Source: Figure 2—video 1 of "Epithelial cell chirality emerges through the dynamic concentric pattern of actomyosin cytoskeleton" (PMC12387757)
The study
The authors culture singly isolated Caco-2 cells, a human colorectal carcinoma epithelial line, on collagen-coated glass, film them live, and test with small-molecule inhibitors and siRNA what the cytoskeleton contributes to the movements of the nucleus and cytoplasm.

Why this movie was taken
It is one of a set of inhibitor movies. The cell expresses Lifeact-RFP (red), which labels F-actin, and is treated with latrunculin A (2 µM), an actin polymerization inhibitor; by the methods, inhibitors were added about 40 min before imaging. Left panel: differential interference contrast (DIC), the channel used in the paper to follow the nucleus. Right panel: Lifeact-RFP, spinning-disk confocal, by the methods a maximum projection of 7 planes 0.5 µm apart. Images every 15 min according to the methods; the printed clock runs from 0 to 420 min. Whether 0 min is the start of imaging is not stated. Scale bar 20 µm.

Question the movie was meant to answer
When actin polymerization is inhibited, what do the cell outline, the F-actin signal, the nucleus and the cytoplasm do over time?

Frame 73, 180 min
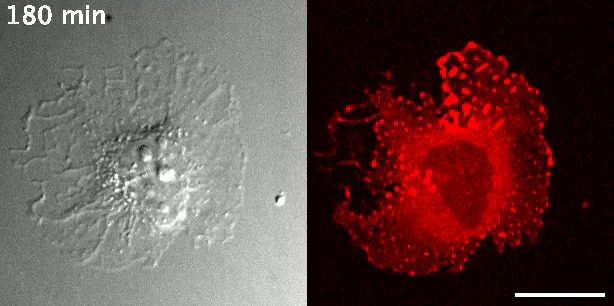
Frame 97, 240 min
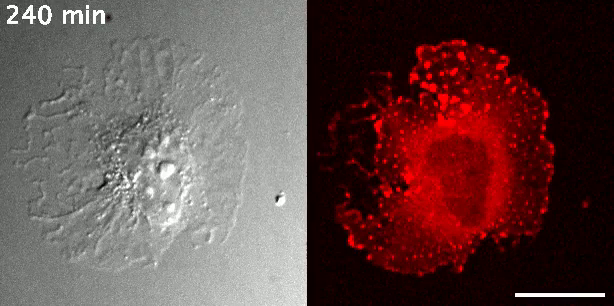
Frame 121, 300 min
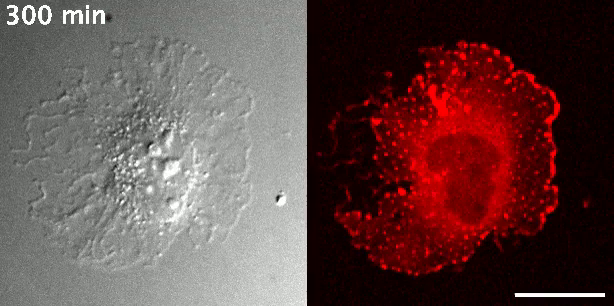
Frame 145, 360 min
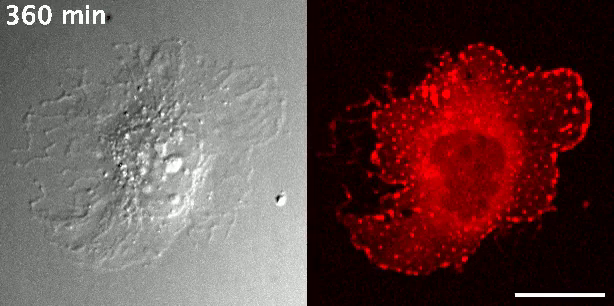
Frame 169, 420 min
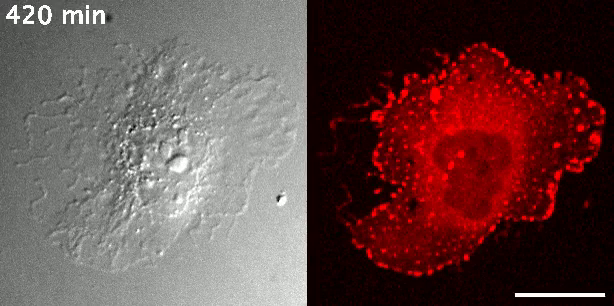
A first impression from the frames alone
The cell meets its own margin, and a long-lived actin aggregate forms at the meeting site. Seen: the lobe side contacts the opposite margin at about 135-150 min. Dense Lifeact clumps then stay near that site for more than four hours, forming a branched mass by 255-315 min, splitting at 360 min and ending as one compact body at 405-420 min, while most other clumps in the lobe fade. Inference: Caco-2 cells form E-cadherin junctions, so two parts of one cell could make an autocellular junction that recruits or stabilises actin. Alternatives are membrane fusion that traps two old rims, or simple coalescence of collapsed actin. Granules appear along the former cleft later, which could mean the gap was sealed or only overlapped.

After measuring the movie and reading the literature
Folding cell lobe buries its actin-rich edge
In one latrunculin-treated cell, a lobe packed with actin clumps folds against the cell's own edge, and bright actin that was already there before contact ends up inside the outline as a moving, slowly shrinking clump; whether the two edges joined, and why the clump lasts, was not tested.

This report rests on one cleft in one latrunculin-treated Caco-2 cell. Its cause cannot be tested here: there is no cadherin or membrane label, no axial section and no second latrunculin movie.

A lobe full of actin clumps swings over a notch and comes to lie against the cell's own edge. The first reader proposed that an actin aggregate then forms and stays at the meeting site, perhaps as an autocellular junction.

The meeting is seen. Two rims with a dark slit are resolved at 105-120 min, and by 180 min no clear slit is left in two of three columns measured; in the third a dip remains. The gap fills from its apex outwards until about 225-270 min. Drift and repeated frames do not explain it.

The aggregate is not born at contact. Bright material was on the cleft-facing flank in five of five time points from 60 to 120 min, and the fixed spot at the later meeting point was bright from 45 min. At two time points, 195 and 210 min, the seam material looks continuous with the lobe's free rim. I infer that the lobe's own rim and foci are carried inside the outline and then break up (about 60%). Nor does it stay: the bright zone moves 11-13 um by 345-420 min, with 38-71% pixel overlap between time points, so that it is one object is not proven.

Several results go against this reading. The largest seam component falls to 152 px at 150 min and then grows to 530 px at 210 min, more than the 387 px before contact. At the lowest threshold, bright area rises from 703 px at 120 min to 752-823 px at 135-165 min; at two higher thresholds the change is small and mixed. Up to 390 min, bright area falls 42% at the seam and 68% in the rest of the lobe, though by 420 min both have lost about 65%. From 255 min the seam holds the larger clump in 12 of 12 time points. Contact may therefore enlarge or protect clumps.

Persistence as such is not unique: three selected foci last 3.5-4.5 h and one body at the other lobe base lasts to 165 min, but all are smaller, and that body began at a cleft apex.

Of four other movies, only the nocodazole cell has a similar cleft; it leaves no dense body, a weak control. Fig 2A shows the lobe and clumps with the cleft open; the text does not describe the closure. Large, coarsening latrunculin foci are known in HeLa cells (PMC5708734). What is left as new is a single case of position, not a mechanism.

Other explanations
(a) E-cadherin autocellular junction recruiting or stabilising actin, about 10%. For: rims touch; growth to 530 px at 210 min; slower loss to 390 min. Against: bright material precedes contact, the zone moves 11-13 um, and the advantage is gone at 420 min. No junction marker: untested.
(b) Membrane fusion trapping two rims, about 12%. For: no clear slit in 2 of 3 columns by 180 min; granules enter the region in DIC later. Against: a dip remains at x=156; a maximum projection cannot separate fusion, overlap or simple filling. Untested.
(c) Coalescence of latrunculin foci not depending on the margins, about 15%. For: such foci coarsen in HeLa cells. Against: rim-to-seam continuity at 195-210 min (by eye, 2 time points).
(d) Artefact, about 3%: drift below 1 px, repeats accounted for, mean signal 57.7 to 61.4. Clipping prevents intensity claims.

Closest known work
Nearest: PMC5708734 (opened in part). In HeLa cells 200 nM latrunculin A makes Lifeact clusters much larger than normal ones after 600-750 s, which grow as their number falls; it relates them to nodes/asters of Luo et al. (not opened). Same: large, coarsening latrunculin foci. Different: HeLa, one tenth the dose, about 1,000 s, no lobe or cleft; NRK cells did not form them. PMC9577410 (opened in part): latrunculin B slows desmosomal turnover in HaCaT; background only. PMC12387757: the source (opened). Left as new: only that in one Caco-2 cell such material is carried in at a closing cleft. Searches for single-cell self-contact found no matching cell-culture report. From memory, self-contact removal by membrane fusion in epithelial cells has been published; not found here, so a lead only.

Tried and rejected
Backward overlap tracking of the mass as one object links to 0 min, but early links may jump between clumps, so it shows only pre-existing material. Peak linking gave 2104 tracks with median life 15 min, so the 3 long-lived foci are a picked minority and not typical; the longest track is off-cell debris. Intensity retention was rejected because pixels are clipped. The first comparison with other clumps included part of the second lobe and was redone.

